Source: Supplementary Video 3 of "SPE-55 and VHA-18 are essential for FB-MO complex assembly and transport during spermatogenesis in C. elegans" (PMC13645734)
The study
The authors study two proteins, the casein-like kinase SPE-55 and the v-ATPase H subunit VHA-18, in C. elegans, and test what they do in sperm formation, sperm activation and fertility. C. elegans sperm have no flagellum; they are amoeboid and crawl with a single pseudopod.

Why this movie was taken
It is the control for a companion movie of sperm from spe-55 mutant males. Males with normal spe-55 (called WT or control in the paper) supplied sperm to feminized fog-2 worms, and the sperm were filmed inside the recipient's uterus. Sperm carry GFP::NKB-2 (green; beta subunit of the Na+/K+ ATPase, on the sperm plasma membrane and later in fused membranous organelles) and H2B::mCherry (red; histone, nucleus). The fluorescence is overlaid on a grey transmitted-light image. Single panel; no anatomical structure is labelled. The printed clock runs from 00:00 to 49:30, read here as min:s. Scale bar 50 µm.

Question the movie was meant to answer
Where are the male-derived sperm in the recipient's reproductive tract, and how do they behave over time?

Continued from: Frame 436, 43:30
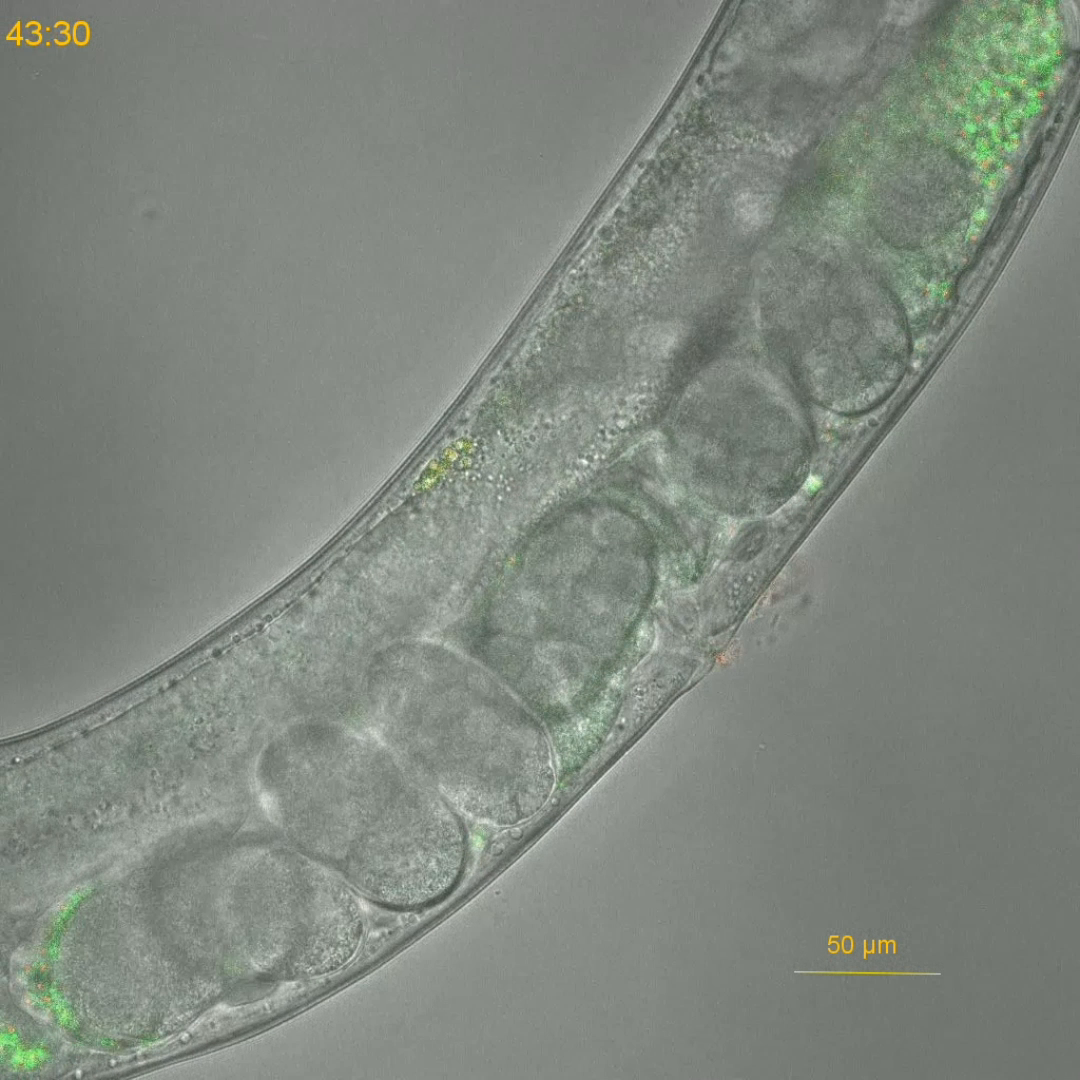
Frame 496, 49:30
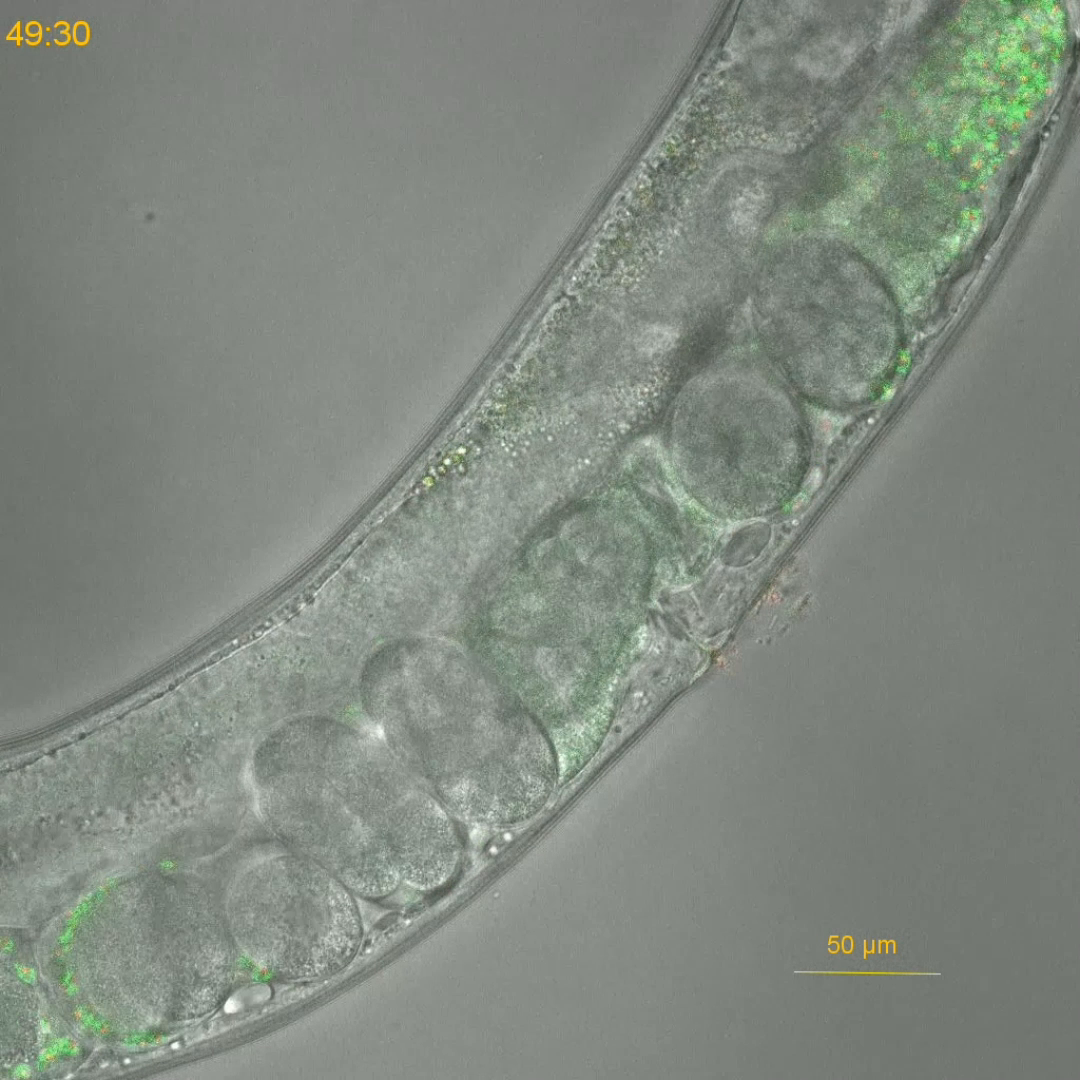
A second oocyte enters the lower spermatheca, repeating the ovulation of 12:30. The compact sperm mass there persists until 49:00, then within 30 s is replaced by a granular cell with GFP::NKB-2 sperm spread around its front. The interval is about 37 min. A curved boundary separates this cell from the newest egg, which lies in the uterus with its own sperm cap. The store was therefore full again when the next oocyte arrived, as repeated fertilization requires.

In the upper arm, several small groups creep rather than travel far. Sperm at the uppermost embryo's wall-facing edge shift only about 5 µm toward the store from 46:30 to 48:30. By 49:30 another spot appears about 12 µm farther along, either by crawling or by coming into focus. The group in the gap stays put. Sperm beside the vulva-ward egg move about 9 µm the other way from 48:00 to 49:30. Slow crawling in both directions fits; these are distinct groups, not one homeward journey.

The younger embryo divides again. Its wall-side cell cleaves at about 46:00, and a cleft crosses the inner part by about 47:00, giving at least three and probably four cells. This comes about 14 min after the first boundary at 32:00.

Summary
In a mated *C. elegans* female, oocytes pass through the spermatheca and enter the uterus as fertilized eggs. Crawling sperm must hold or regain their place in this store. From 00:00, GFP::NKB-2 sperm with H2B::mCherry nuclei are already packed at the spermathecal ends of both arms, with smaller groups between eggs and the uterine wall. The upper-arm mass persists to 49:30, with no ovulation seen in that arm. The lower arm goes through a full cycle. An oocyte displaces the spermathecal sperm by 12:30 and probably passes into the uterus by about 16:30. Sperm cap its rear, and from about 23:00 a compact mass is visible again behind the valve. A second oocyte displaces that mass at 49:30, about 37 min after the first. A few sperm probably crawl toward the lower spermatheca: about 6 µm/min at 00:00–03:30 and about 12 µm/min at 08:00–10:00. Embryos develop alongside: one is two-celled at the start. Its neighbour probably forms a transient furrow, shows a division boundary from about 32:00 and divides again at about 46:00.

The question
The movie answers the location part fairly clearly and the behaviour part only partly. Control sperm are concentrated at the spermathecal ends of both arms, with minorities beside eggs and near the vulva (00:00, 08:00, 26:00, 49:30). The lower spermatheca is identified by two oocytes passing through it, but lies partly outside the field. The upper mass is wide and has no resolved valve, so it may include the adjoining uterus. Most sperm stay in place. When an egg passes, some are left capping it in the uterus while the store behind it is full again before the next ovulation (12:30–49:00). Small groups crawl, often but not always toward the store. Published wild-type sperm average 8.6 µm/min in the uterus (PMC3561059), close to the tracks here. Focal shifts prevent tracking most individuals, pseudopods are not resolved, and initial arrival preceded filming. In the companion spe-55 movie, sperm remain clumped on both sides of the vulva for an hour, a clear contrast with this one.

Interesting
1. Sperm linger in crevices between eggs and wall, then some seem to leave. Both clear crawlers stop where an egg meets the wall or the next egg. These niches could be waypoints sheltering sperm from egg traffic, or simply traps. Confidence is moderate for lingering and low for departure. Fast z-stacks with sparsely labelled sperm would test it, comparing MSP-impaired sperm or hosts with reduced prostaglandin synthesis.

2. After ovulation the lower arm holds two sperm populations, one behind the valve and one capping the egg just delivered. The cap thins at times as the inner mass grows, which would fit sperm crawling back as known from hermaphrodites (PMC7340503). Alternatively, sperm never left the spermatheca and came back into view. I am confident of the two populations, less so of traffic between them. Photoconverting the cap and following it across a labelled valve would decide.

3. The younger embryo's furrow regresses by about 10:30, but a division boundary appears only about 20 min later. The next cleavage then follows after about 14 min. The first gap is long for normal pseudocleavage followed by cleavage, so mounting or compression may slow development, or I misread the furrow or missed an earlier division out of plane. Confidence is low. Myosin and histone markers in the embryo, compared with unmounted embryos, would decide.

